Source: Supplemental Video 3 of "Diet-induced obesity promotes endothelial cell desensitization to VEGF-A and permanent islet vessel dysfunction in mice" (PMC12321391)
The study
The authors transplant mouse islets into the anterior chamber of the eye of recipient mice, where the grafts gain a blood supply and can be imaged in the living, anaesthetised animal. They compare islet vessels in male mice on a control or a Western diet, including how blood flow responds to the growth factor VEGF-A.

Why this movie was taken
It illustrates the method for measuring islet blood flow velocity. A small number of red blood cells in each mouse were prelabelled with a lipophilic fluorescent dye (shown red) and followed in fast time-series scans. This is a control animal. The grey signal is not explained in the caption; it may be backscattered light from the islet, but this is unsure. The printed clock runs from 00:00 to 00:12, most likely minutes:seconds; the paper gives 18 ms between consecutive images in a related figure. About half of the file's frames are repeats. Scale bar 50 µm.

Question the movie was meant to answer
Can single labelled red blood cells be seen and followed in the vessels of a living islet graft, and how do they move?

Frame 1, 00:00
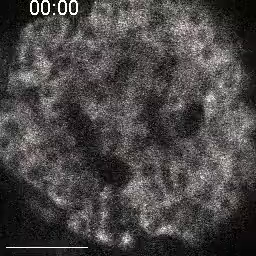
The graft is a living islet, about 150 µm across, that has settled in the anterior chamber of a recipient mouse's eye. Most islet cells are beta cells, which sense glucose and release insulin. They rely on a dense, fenestrated capillary network to bring glucose and oxygen and carry hormone away. In such grafts, vessels typically grow in from the iris and join with surviving donor endothelium, and the recipient's heart then drives the flow. Arteriolar tone, and probably capillary pericytes, set how much blood each branch receives.

The experiment uses sparsely dye-labelled red cells as tracers: unlabelled neighbours stay invisible, so one cell's displacement between fast scans gives a local flow velocity, in this case under control conditions.

At this moment the endocrine tissue forms a compact, rounded mass with a lobed edge, its grey signal probably light scattered by granule-rich cells. Weakly scattering gaps run between the cell groups, including two pronounced ones in the central and lower islet. These are candidate blood-filled vessels, though some are nearly 20 µm wide, broad for capillaries, and could be larger vessels, shadows or other gaps. No labelled red cell stands out in this plane, as expected when tracers are rare and pass quickly, so perfusion remains to be shown.

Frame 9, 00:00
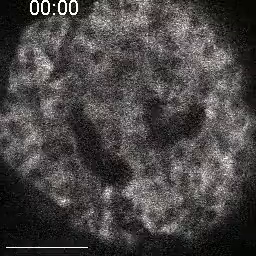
The islet has probably moved slightly along the viewing axis, carried by the animal's breathing or pulse, so a neighbouring slice of the same tissue is now in focus. Cell groups change across the whole graft at once, within the same clock second: bright clusters at the lower margin fade while gaps open elsewhere. Vessel dilation would act locally, and smooth muscle or pericytes usually take seconds to change calibre, so a vasomotor response is unlikely.

The new slice strengthens the case that the gaps are vessels. The patchy gap in the lower islet now reads as one continuous channel, roughly 55 µm long and 15 µm wide, and the gap on the opposite side of the centre curves into a U, as a looping or branching vessel would. A narrower cleft also appears between cell groups near the upper edge. Still, no discrete labelled red cell is visible in any of them, so flow is not yet shown.

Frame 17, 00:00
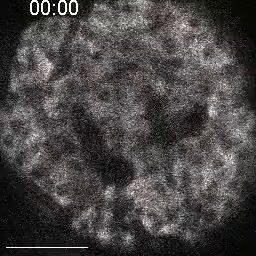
The islet is probably being rocked through the focal plane by the heartbeat rather than drifting steadily. Bright cell clusters at the lower margin recover, dim again about 0.11 s after the previous dip, and then return, while other cell groups change across the graft with barely any sideways shift. That spacing fits a mouse heartbeat better than slower breathing (below about 3 per second under anaesthesia [PMC10911610]), though two dips are too few to establish a rhythm.

Both large gaps persist, as fixed vessel anatomy would. The lower channel keeps a broad, rounded end while its upper stretch looks fainter, and the U-shaped gap now reads more like two limbs meeting in a V. A tilted or branching vessel cut at a slightly different depth would explain this without any change in calibre.

No labelled red cell can be distinguished in either gap. That does not imply stalled blood: unlabelled cells could be streaming through unseen, so perfusion remains untested.

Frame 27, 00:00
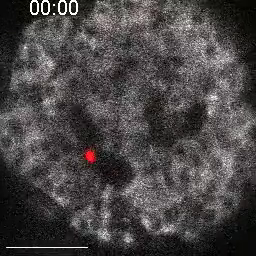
The islet is now shown to be perfused: a labelled red cell has reached its interior, carried by the recipient's circulation. Five successive sightings fit one cell that appears at the islet's rim, follows the margin, turns inward as a blurred signal, enters the upper end of the lower channel and runs down it. With sparse labelling and such an orderly path, one cell is more likely than several. The spot is now 6-7 µm across, about the size of a mouse red cell.

If it is one cell, it covered roughly 95 µm in about 0.14 s by the clock, so it averaged about 0.6-0.7 mm/s.

The route runs from periphery toward core, but direction alone does not say whether the vessel supplies or drains the tissue. The cell lies close to one wall, within the average margins of the dark channel, so the channel is probably a lumen with this cell travelling off-centre, unless a narrower vessel overlaps it. Flow in the V-shaped gap remains unshown.

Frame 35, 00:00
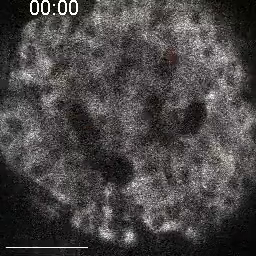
The islet's circulation carries the labelled red cell to the end of the lower channel and then probably out of the focal plane. The likely same cell advances about 20 µm to the channel's rounded end, roughly 0.6 mm/s, where its signal broadens to about twice its earlier width and dims before vanishing. A vessel turning up or down in depth would explain this better than a cell stopping, since a stalled cell should stay visible while the surrounding tissue remains in view. The cell keeps to one side of the channel throughout, as a red cell near the wall of a wide lumen would, though a narrower overlapping vessel is not excluded.

Faint, blurred dye signals then appear in the upper islet and, one image later, nearer the channel's upper end, which fits another out-of-focus cell heading for the channel. A further faint signal appears in the upper islet about 45 µm away from it. Because that lies back the other way, it is probably a different cell in another branch. These signals are too faint for a reliable velocity. The V-shaped gap still shows no tracer.

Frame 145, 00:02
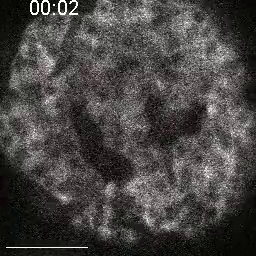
The islet is being perfused through several vessels at once, and their flow directions can now be read. The V-shaped gap carries labelled cells in both limbs, and three of them pass the same way: from the upper islet down the inner limb or its junction, then up the outer limb, at about 0.4-0.7 mm/s. The gap is therefore very probably a flowing vessel.

The lower channel receives cells from two sources. Some come inward from the rim and keep to the outer wall. Others appear in the upper islet, leave focus briefly, and enter the channel's upper end about 0.1 s later, running nearer its middle. Two streams joining and travelling side by side suggest a wide, collecting type of vessel, although a capillary anastomosis is possible.

Another cell sweeps along the lower rim, about 110 µm in 0.29 s. It slows from roughly 0.6 to 0.3 mm/s on the way, partly just outside the endocrine tissue, so this is probably a surface or iris-connected vessel.

Both gaps are similar in width now that the tracers have passed, so there is no sign of vasomotion, and the blank moment reflects sparse labelling rather than stopped flow.

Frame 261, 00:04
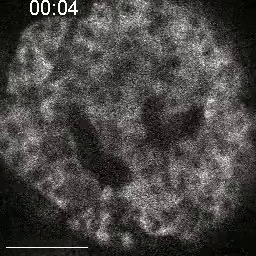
The islet keeps drawing recipient blood through several routes. A single labelled red cell runs along the lower rim, about 105 µm in 0.29 s, or close to 0.4 mm/s on average. It enters at roughly 0.6 mm/s and slows to about 0.3 mm/s, repeating the earlier course and slowing, as expected of an established vessel.

The lower channel again receives both streams. One cell from the rim keeps to the outer wall, while others seen in the upper islet enter nearer the middle, and one sits well inside the rounded end. Together the tracers now span much of the channel's width, so it is very probably a lumen rather than a dark gap with a vessel beside it.

Several cells pass through the V-shaped gap, always from the inner limb to the outer. A drawn-out signal about 17 µm long above it is best explained by two cells close together, since two separate cells appear two images later. Another cell in the upper islet is slim, about 12 by 4 µm, and may be squeezing through a capillary. Motion during the scan would lengthen a cell too little to explain this.

Both gaps keep similar calibre, giving no sign of vasomotion, and the current absence of tracers again reflects sparse labelling.

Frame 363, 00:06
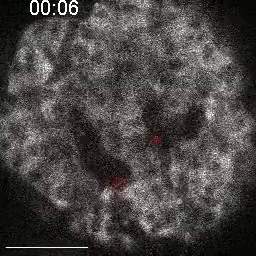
The islet's inward route works again: labelled red cells run along the rim, turn inward, and travel down the lower channel to its rounded end, the same order as before. Sightings from the rim to the end fit one cell covering about 105 µm in 0.22 s, or around 0.5 mm/s.

This cell is the second of three closely spaced cells in the channel. The first and third were seen in the upper islet just beforehand and run nearer the channel's middle. Each advances between images, so the positions stay filled because a train is passing, not because cells slow or stop. Two joining streams sharing one channel remain the simplest reading. At the rounded end the signal is now dim and about 10 µm wide, probably a cell leaving the focal plane through a vessel that turns in depth.

A cell on the lower rim takes a different turn, leaving the tissue edge for a dimmer path outside it, so this vessel forks.

Labelled cells also reappear in the V-shaped gap, again passing from inner to outer limb. They return after an empty spell of about 0.7 s while both gaps keep their width, which fits chance spacing of rare tracers rather than vasomotion.

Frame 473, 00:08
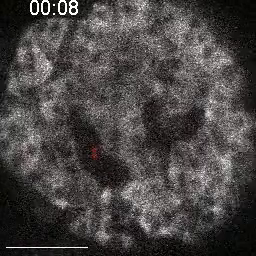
The islet's V-shaped gap now shows that it divides its flow. Labelled cells enter from the upper islet through one limb and reach the junction. Most continue up the other limb, as before, but about four pass down into a narrow cleft below it and travel on for 15-30 µm. The gap is therefore probably a branched vessel with a wide and a thin outlet. Speeds through it are mostly 0.3-0.5 mm/s, though one small, dim cell creeps across the junction at about 0.2 mm/s. A blurred signal beyond the wider limb hints that this outlet continues at another depth.

Two labelled red cells travel as a pair along the lower rim, each advancing about 10-13 µm per image, roughly 0.3 mm/s. Another cell takes the dimmer outer branch of the same fork at a similar speed, so blood is shared between two rim paths.

The lower channel is still perfused by both the rim and upper-islet streams, and a faint tracer now sits within its mid-portion. Neither gap has clearly changed calibre, so sparse labelling again explains the empty V.

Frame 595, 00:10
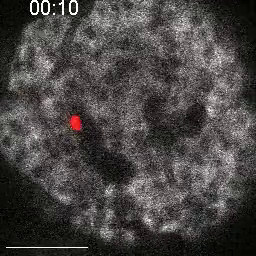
The islet's rim-to-channel flow is reproducible. Two labelled red cells, roughly 0.4 s apart, follow the same course along the upper rim, inward, and into the lower channel at about 0.5-0.6 mm/s. The second is now entering the channel's upper end. The first reappears, blurred, just beyond the channel's rounded end, so blood probably leaves there through a vessel at another depth.

A burst around 00:09 shows the confluence clearly: cells from the rim run along the outer wall, while cells from the upper islet run nearer the middle, the two lanes about 4 µm apart. In laminar flow, merging streams mix little over so short a distance.

Near the lower margin, one faint cell arrives at about 0.5 mm/s, slows to about 0.2, almost stops, then moves on at about 0.1 mm/s. Its path closely matches one that earlier cells covered at about 0.3 mm/s. A brief obstruction or fall in driving pressure could explain this, as could a neighbouring branch at another depth.

Three cells also cross the V-shaped gap, again from inner to outer limb. Neither gap has clearly changed calibre.

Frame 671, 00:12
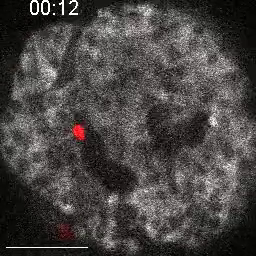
The islet's circulation sends another labelled red cell down the rim-to-channel route, so its flow is repeatable in path and pace. After about 0.4 s with no clear tracer, a cell appears faintly at the upper rim, then lower on the rim, then at the lower channel's upper end. If these are one cell, it moved at roughly 0.5-0.6 mm/s. Earlier in this interval the channel again received cells from both the rim and the upper islet, and one crossed the V-shaped gap from inner to outer limb.

A second cell moves along the lower rim at the same time, about 40 µm in 0.07 s, or roughly 0.5 mm/s, and dims as it takes the outer branch of the fork. Fast entry followed by about 0.3 mm/s downstream is the pattern seen in this vessel before. Division of blood at the fork or a wider lumen beyond it could explain the slowing.

The islet slides about 9 µm as a whole in the final 0.2 s, well beyond its usual rhythmic motion, so a body movement or deeper breath is likely and adds error to these speeds. Both gaps keep their calibre within that motion, so the tracer-free spell again fits sparse labelling, not vasomotion or stopped flow.

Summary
The graft is a perfused islet: endocrine cells surround two wide lumens through which the recipient's circulation carries blood. Over the movie, tracers sweep more than 90% of the area of each dark gap, so both are very probably vessels. From 00:00 to 00:12, cells repeatedly come inward from the rim and down the lower channel. A second stream from the upper islet joins it, and the two run side by side to the rounded end, at about 0.6 mm/s (mostly 0.5-0.8). In the V-shaped gap cells enter from the upper islet; most leave by the outer limb, and about four turn into a thin cleft between 00:06 and 00:08. Speeds there are mostly 0.3-0.5 mm/s. Along the lower rim cells enter at about 0.5-0.7 mm/s, slow to about 0.3 and divide at a fork; near 00:10 one nearly stops before moving on. The islet rocks through focus about 1.6 and 8 times per second, as breathing and heartbeat would drive it, and slides about 9 µm at the end. The average width of the lower channel changes by less than 2%, and the V varies only slightly, so vasomotion is not evident. Tracer-free spells probably reflect sparse labelling.

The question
Yes, for short stretches. Single labelled red cells are visible in about two thirds of the distinct images checked, and many can be followed through three to nine successive images. They move fast, in a consistent direction in each vessel. Identity is inferred where a cell leaves focus or several pass together. Absolute speed rests on the clock, which advances evenly and puts distinct images about 36 ms apart. If they were really 18 ms apart, speeds would double, but so would the heartbeat-like rhythm, to about 16 per second. That exceeds the mouse range of up to about 10 per second [PMC10911610], so the clock is probably right. Flow out of the imaged plane is not measured.

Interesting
1. The lower channel joins two inflows, one from the rim and one from the upper islet, while the V divides its flow. Joining suggests a collecting, venule-like vessel and dividing a distributing one, but capillary loops could do either. Inward movement alone therefore does not show that outer cells are perfused first. Confidence is high for the directions and low for vessel type. Plasma dye with smooth-muscle labels, imaged in depth, would decide.

2. The two streams keep separate lanes about 4 µm apart in a channel about 15 µm wide, so hormone picked up by each may mix slowly. The lanes are clear; their effect on signalling is a guess. Timed dye delivery to one inflow would test it.

3. Channel speed may vary by about 10% with the heartbeat, and one lower-rim cell nearly halts where others passed quickly. Pulse pressure, brief obstruction or a branch at another depth could explain these. Confidence is low. Faster imaging synchronised to ECG and breathing would separate them.

